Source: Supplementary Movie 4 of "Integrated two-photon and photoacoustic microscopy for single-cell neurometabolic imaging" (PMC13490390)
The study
The authors combine two-photon microscopy of neuronal calcium with photoacoustic microscopy of red blood cell oxygenation and flow in the cortex of awake, head-fixed GCaMP mice, imaged through a cranial window about 100–300 µm below the dura.

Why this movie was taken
One neuron (N1, white outline) is targeted with a focused 800-nm femtosecond laser for 1 s, with recording before and after; a brief pause in the video marks the stimulation. Top left: GCaMP fluorescence (green, brighter when calcium rises) and photoacoustic signal from hemoglobin (red, blood vessels). Top middle: hemoglobin oxygen saturation (blue 0% to red 100%); arrows give flow direction in capillaries P1–P5. Top right: oxygenation-coded line scans along P1–P5 (position across, time down). Bottom left: calcium traces of 24 neurons. Bottom right: relative change in oxygen release rate in P1–P5; the orange dashed line presumably marks stimulation. Image scale bars 50 µm; line scan bars 100 µm and 100 ms. Clock in seconds, 0 to about 422 s; playback is labelled 10X, later 15X.

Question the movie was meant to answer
What happens, if anything, to calcium in the target and other neurons, and to capillary oxygenation and oxygen release, when a single neuron is stimulated?

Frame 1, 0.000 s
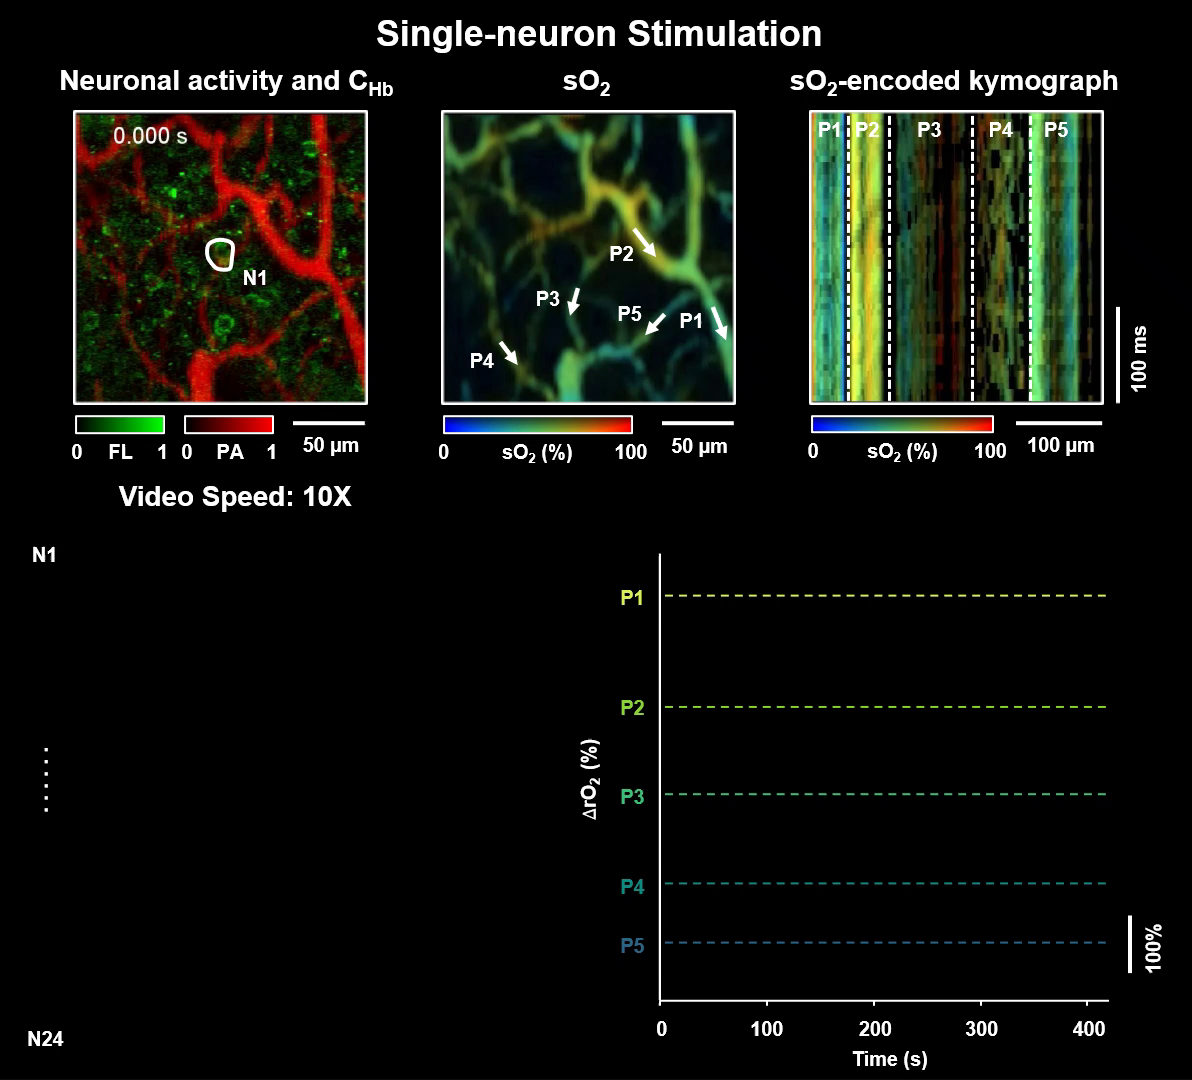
This patch of awake cortex couples neurons that spend oxygen to the capillaries that deliver it. Spiking opens calcium channels and brightens GCaMP, while restoring ion gradients afterwards costs ATP, made mostly by mitochondrial respiration. Oxygen leaves hemoglobin and diffuses tens of micrometres to the cells; in other cortical work, active neurons and astrocytes also signal to arteriolar smooth muscle and pericytes to raise flow. The laser will test whether exciting N1 alone changes its neighbours' calcium or oxygen release nearby.

For now the tissue is unstimulated. Several somata show dim rings of GCaMP around dark centres, as expected of an indicator excluded from the nucleus, and N1 is no brighter than its surroundings, so nothing suggests strong firing. N1 lies on the course of P3, which reaches its edge and leaves from its other side, although depth could separate them; P2 passes about 40 µm away, while the marked stretches of P1, P4 and P5 are roughly 70-100 µm off. P3 is therefore the capillary best placed to feel N1's demand. Blood in P2 is relatively well oxygenated and runs into a junction that P1 drains at lower saturation, probably because poorer blood joins from the other branch. P3 and P5 head toward a wide trunk of intermediate saturation, plausibly a venule. The broken line-scan signal in P3 and P4 fits sparse red cells passing singly, though weak signal could contribute. No calcium or oxygen-release history exists yet, so resting variability is still unknown.

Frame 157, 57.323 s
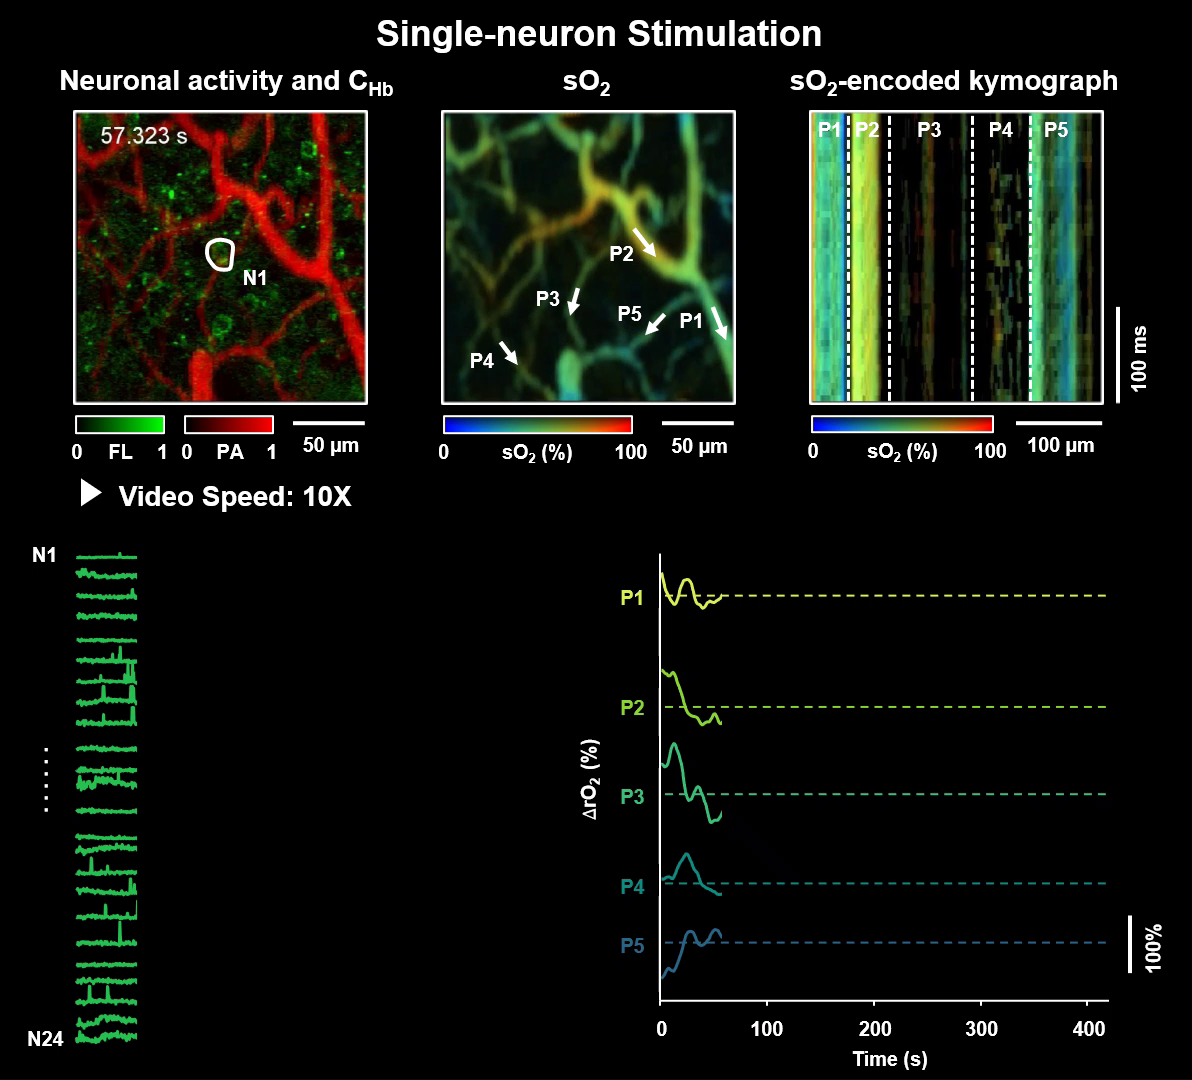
The cortex is still at rest, and it is already restless: a subset of neurons fires spontaneously while oxygen release drifts in every capillary. Sharp GCaMP transients, probably brief spike bursts, appear in about half the traced cells, several clustering near 50-57 s as if sharing input. N1 stays nearly flat, apart from one tiny blip, and no stimulation mark has appeared.

Oxygen release in P2 falls from about +60% to nearly −30%, and P3 peaks near +85% and then drops to about −50%. As they fall, P1, P4 and P5 rise together and peak near 25-28 s, P1 from −15% to +28%, P4 to nearly +50% and P5 from −50% to about +20%. A joint rise of tens of percent in these three capillaries can therefore occur without any stimulus. The opposite trends argue against one field-wide cause such as arousal and suggest that red cells redistribute between branches. P3's line scan supports this: a slanting dark gap near 10 s looks like plasma passing between red cells, and its hemoglobin signal then falls to about a third, although focus settling in the first 40 s could also dim it. P5's blood becomes less saturated along its length, consistent with greater extraction. Any stimulus effect must exceed these swings.

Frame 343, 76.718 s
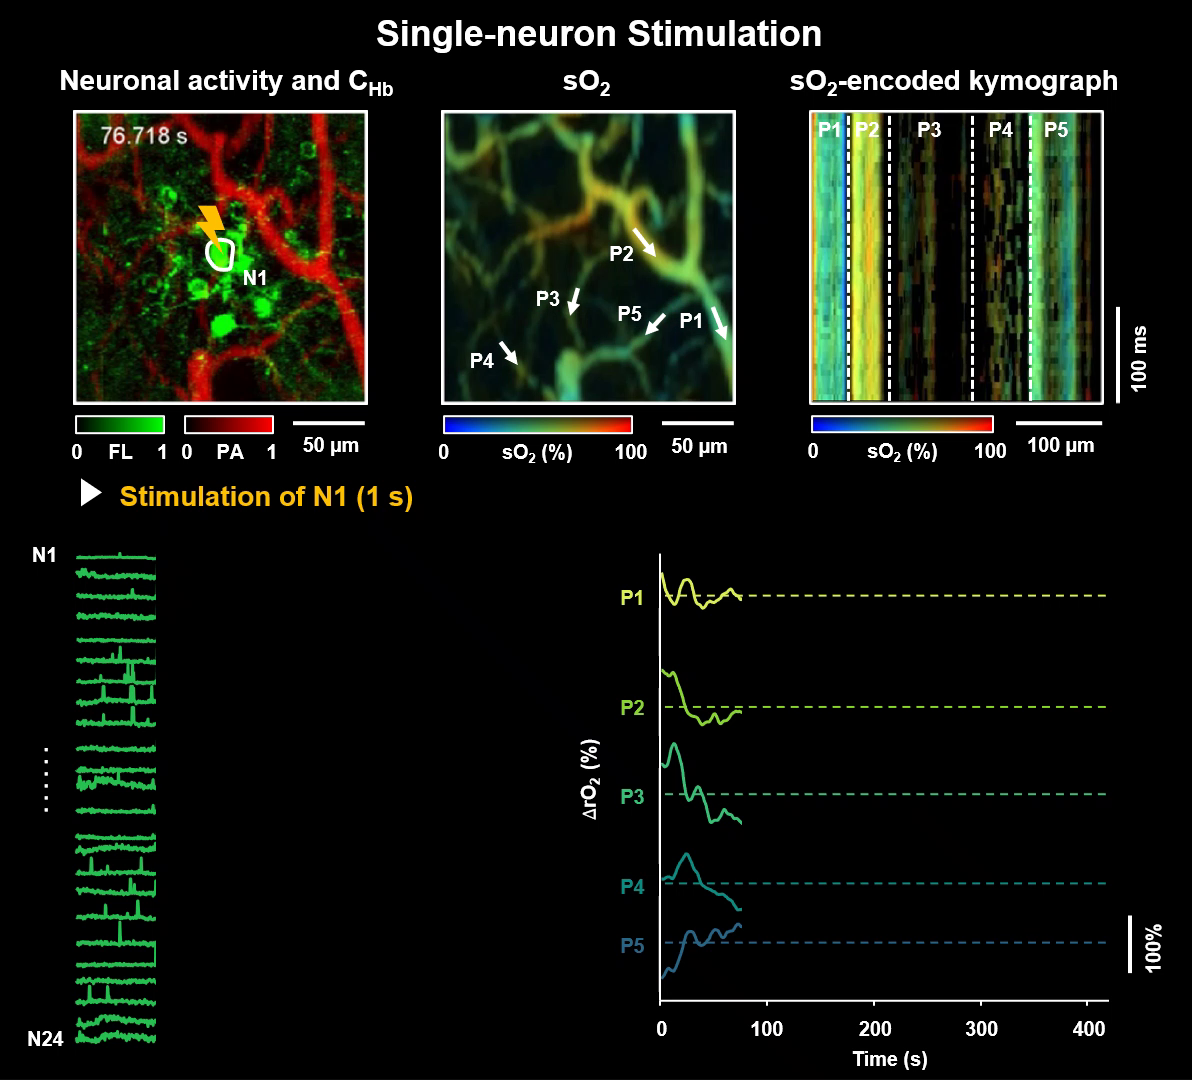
The laser has driven a large calcium rise in N1 and in a cluster of surrounding cells. At 74.994 s the field is still at rest, apart from brief transients in two or three traced cells. By 76.718 s GCaMP fills N1 and several somata within about 50-60 µm, along with thin processes beside and beyond them, while ring-shaped cells farther out look unchanged. Some somata now glow through their formerly dark centres, suggesting a strong signal, although saturation or out-of-focus light could also fill them.

In N1, focused femtosecond light probably admits calcium through a perturbed membrane or releases it from internal stores. The neighbours could be recruited by synapses, by diffusing glutamate, ATP or potassium, or by the light directly. One image after the pulse cannot give their order, and GCaMP reports calcium, not spikes.

The capillaries show no clear response yet, and the background was already moving. Hemoglobin saturation rose by about 5 points across the whole vessel map at 71-73 s and fell back before the pulse, possibly a brief arousal or breathing change, or a shared measurement drift. Oxygen release in P3 and P4 was already about 50% below reference and P5 about 30% above and climbing, while P1 had peaked near 66 s and slipped back to reference, so these offsets predate the stimulus.

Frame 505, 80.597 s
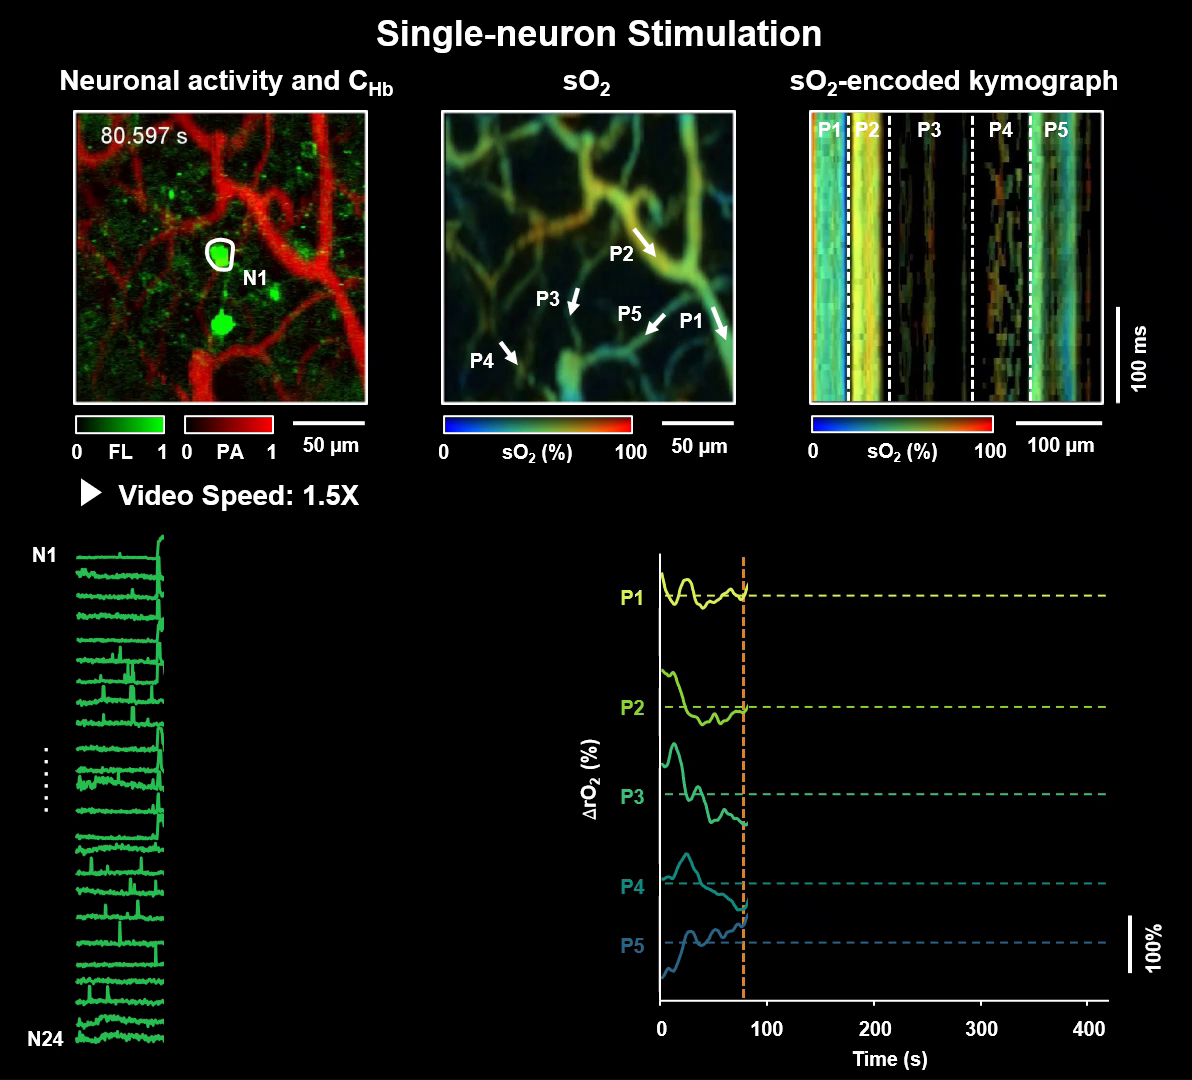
Calcium recruitment continues for a short while after the pulse, and the neighbours then clear it at very different rates while N1 stays loaded. Somata closest to N1, and a large one toward P5, dim within about two seconds. A cell about 50 µm away on the side away from P2 is near rest in the first image after the pulse, brightens 0.4 s later and fades by 79.3 s; a small cell beside the large one peaks only at 78.0 s and is still bright. A diffuse soma near the P2-P1 junction keeps brightening until 79.7 s. These late rises cannot come from the light directly, and fit activity or released chemicals spreading through the network.

By 80.6 s the strongest signals are in N1, that small cell, and a cell about 50 µm from N1 near the trunk, whose soma is linked to N1's position by a beaded process that plausibly crosses the laser focus, though contact is unproven. The traces show 11 of the 23 other neurons responding, whereas most lower traces stay flat. In awake visual cortex, driving one pyramidal cell to fire recruits under 1% of neighbours (PMC5911487), so ordinary output from N1 alone is an unlikely cause. N1's plateau suggests continued entry through a perturbed membrane, store release or persistent firing.

Oxygen release turns slightly upward in P1, P4 and P5 around the stimulation line, while P2 and P3 are nearly flat. These shifts remain within resting swings, so a vascular response is not yet established.

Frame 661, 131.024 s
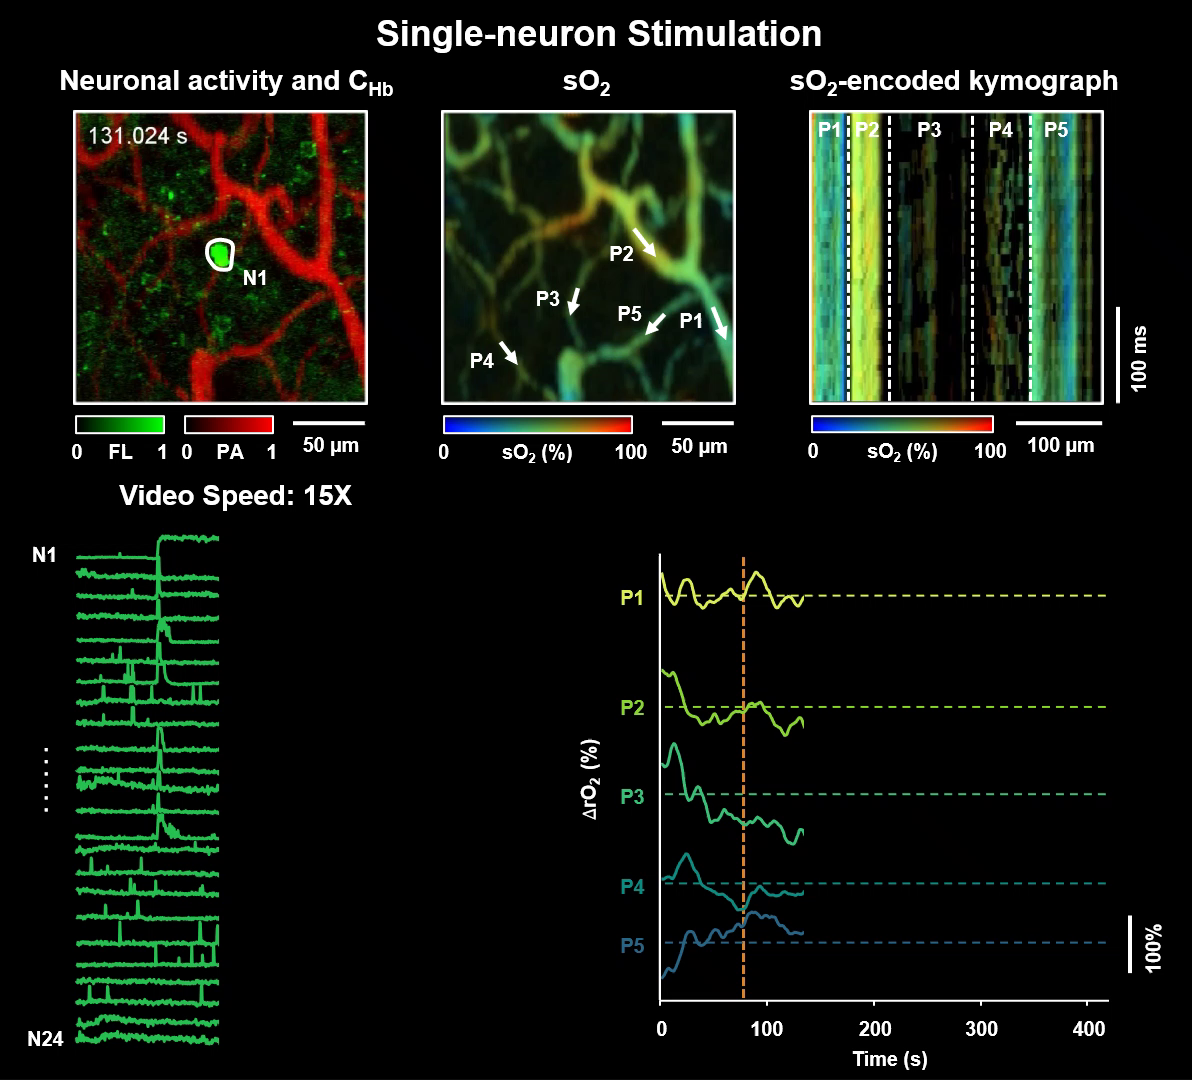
N1 is now the only cell that has failed to restore its calcium. The bright cell near the trunk regains its dark centre by about 82 s and reaches rest near 88-90 s, fading smoothly as if pumping calcium out. The small cell toward P5 instead flickers at a high level until about 87 s, more like repeated firing, and one trace takes about 20 s to settle. Spontaneous transients reappear in several unrecruited neurons, with a cluster near 110-121 s, so part of the network is active. N1's flat, filled signal after more than 50 s fits failed calcium clearance, probably from membrane or mitochondrial damage, better than a burst; prolonged firing or laser-altered fluorescence could also contribute. In injured neonatal slices, GCaMP-filled neurons did not join evoked activity (PMC11232372).

Oxygen release rises together in P1, P4 and P5, peaks about 10-15 s after the pulse, then eases back. P1 goes from reference to about +40%, P4 from roughly −45% to near reference, and P5, already climbing, from +30% to about +50%. Higher respiration and added flow could both contribute. However, the same three capillaries rose together by as much or more near 25 s without a stimulus. P3, the capillary running past N1, and P2, about 40 µm away, barely change and then fall, P3 to about −85%, whereas the capillaries that rise are the more distant ones. The timing is suggestive, but neither size nor location singles out N1's demand.

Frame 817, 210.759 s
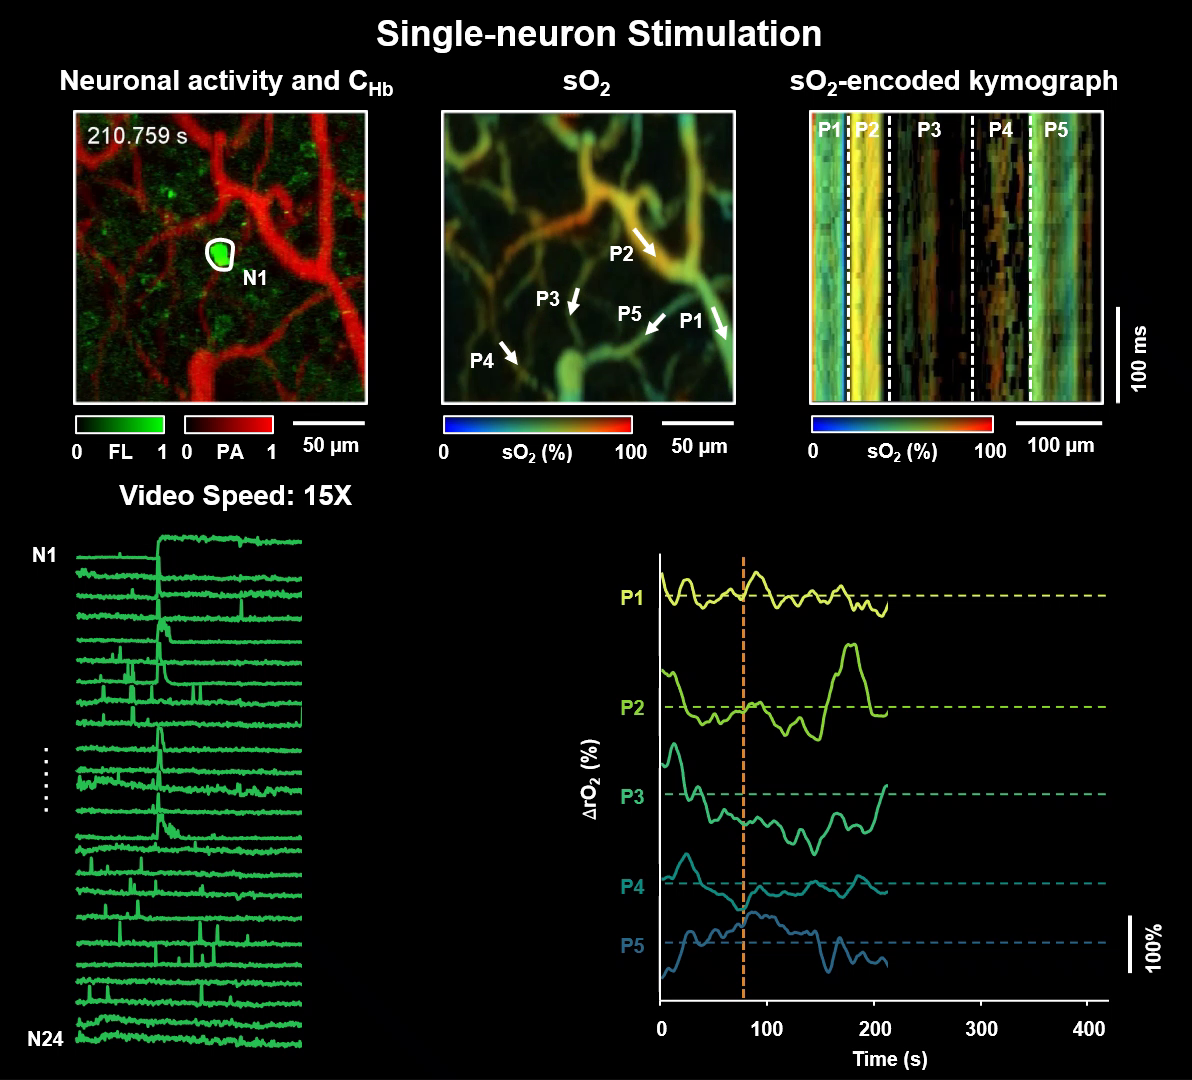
The capillaries are now swinging widely without any matching burst in the traced neurons, which weakens a lasting stimulus effect on oxygen supply. After about 150 s, P2's oxygen release climbs from roughly −60% to about +110% near 180 s, then returns close to reference by 200 s. P5 drops from about +15% to −50% as P2 begins rising, rebounds briefly and falls again. P3 bottoms out near −100% around 143 s and recovers to slightly above reference. P1 and P4 vary less.

P2's surge begins together with signs of movement: at about 152-157 s the vessel image is distorted, many calcium traces flick together in both directions, and P1's line scan loses more than half its signal, with a second loss near 174 s. The animal probably moved or became aroused, which could shift red-cell flow between branches, although motion could also inflate these values. Only sparse, isolated calcium transients accompany the swings, so a local surge in neuronal demand is less likely, though untraced neurons or astrocytes could contribute. In the last few seconds blood across the whole vessel map looks better oxygenated, a shared shift rather than one near N1.

N1 stays filled and bright over 130 s after the pulse, strengthening the case for lasting damage or altered fluorescence. Its neighbours remain near resting levels, so N1's persistent state is not visibly recruiting them.

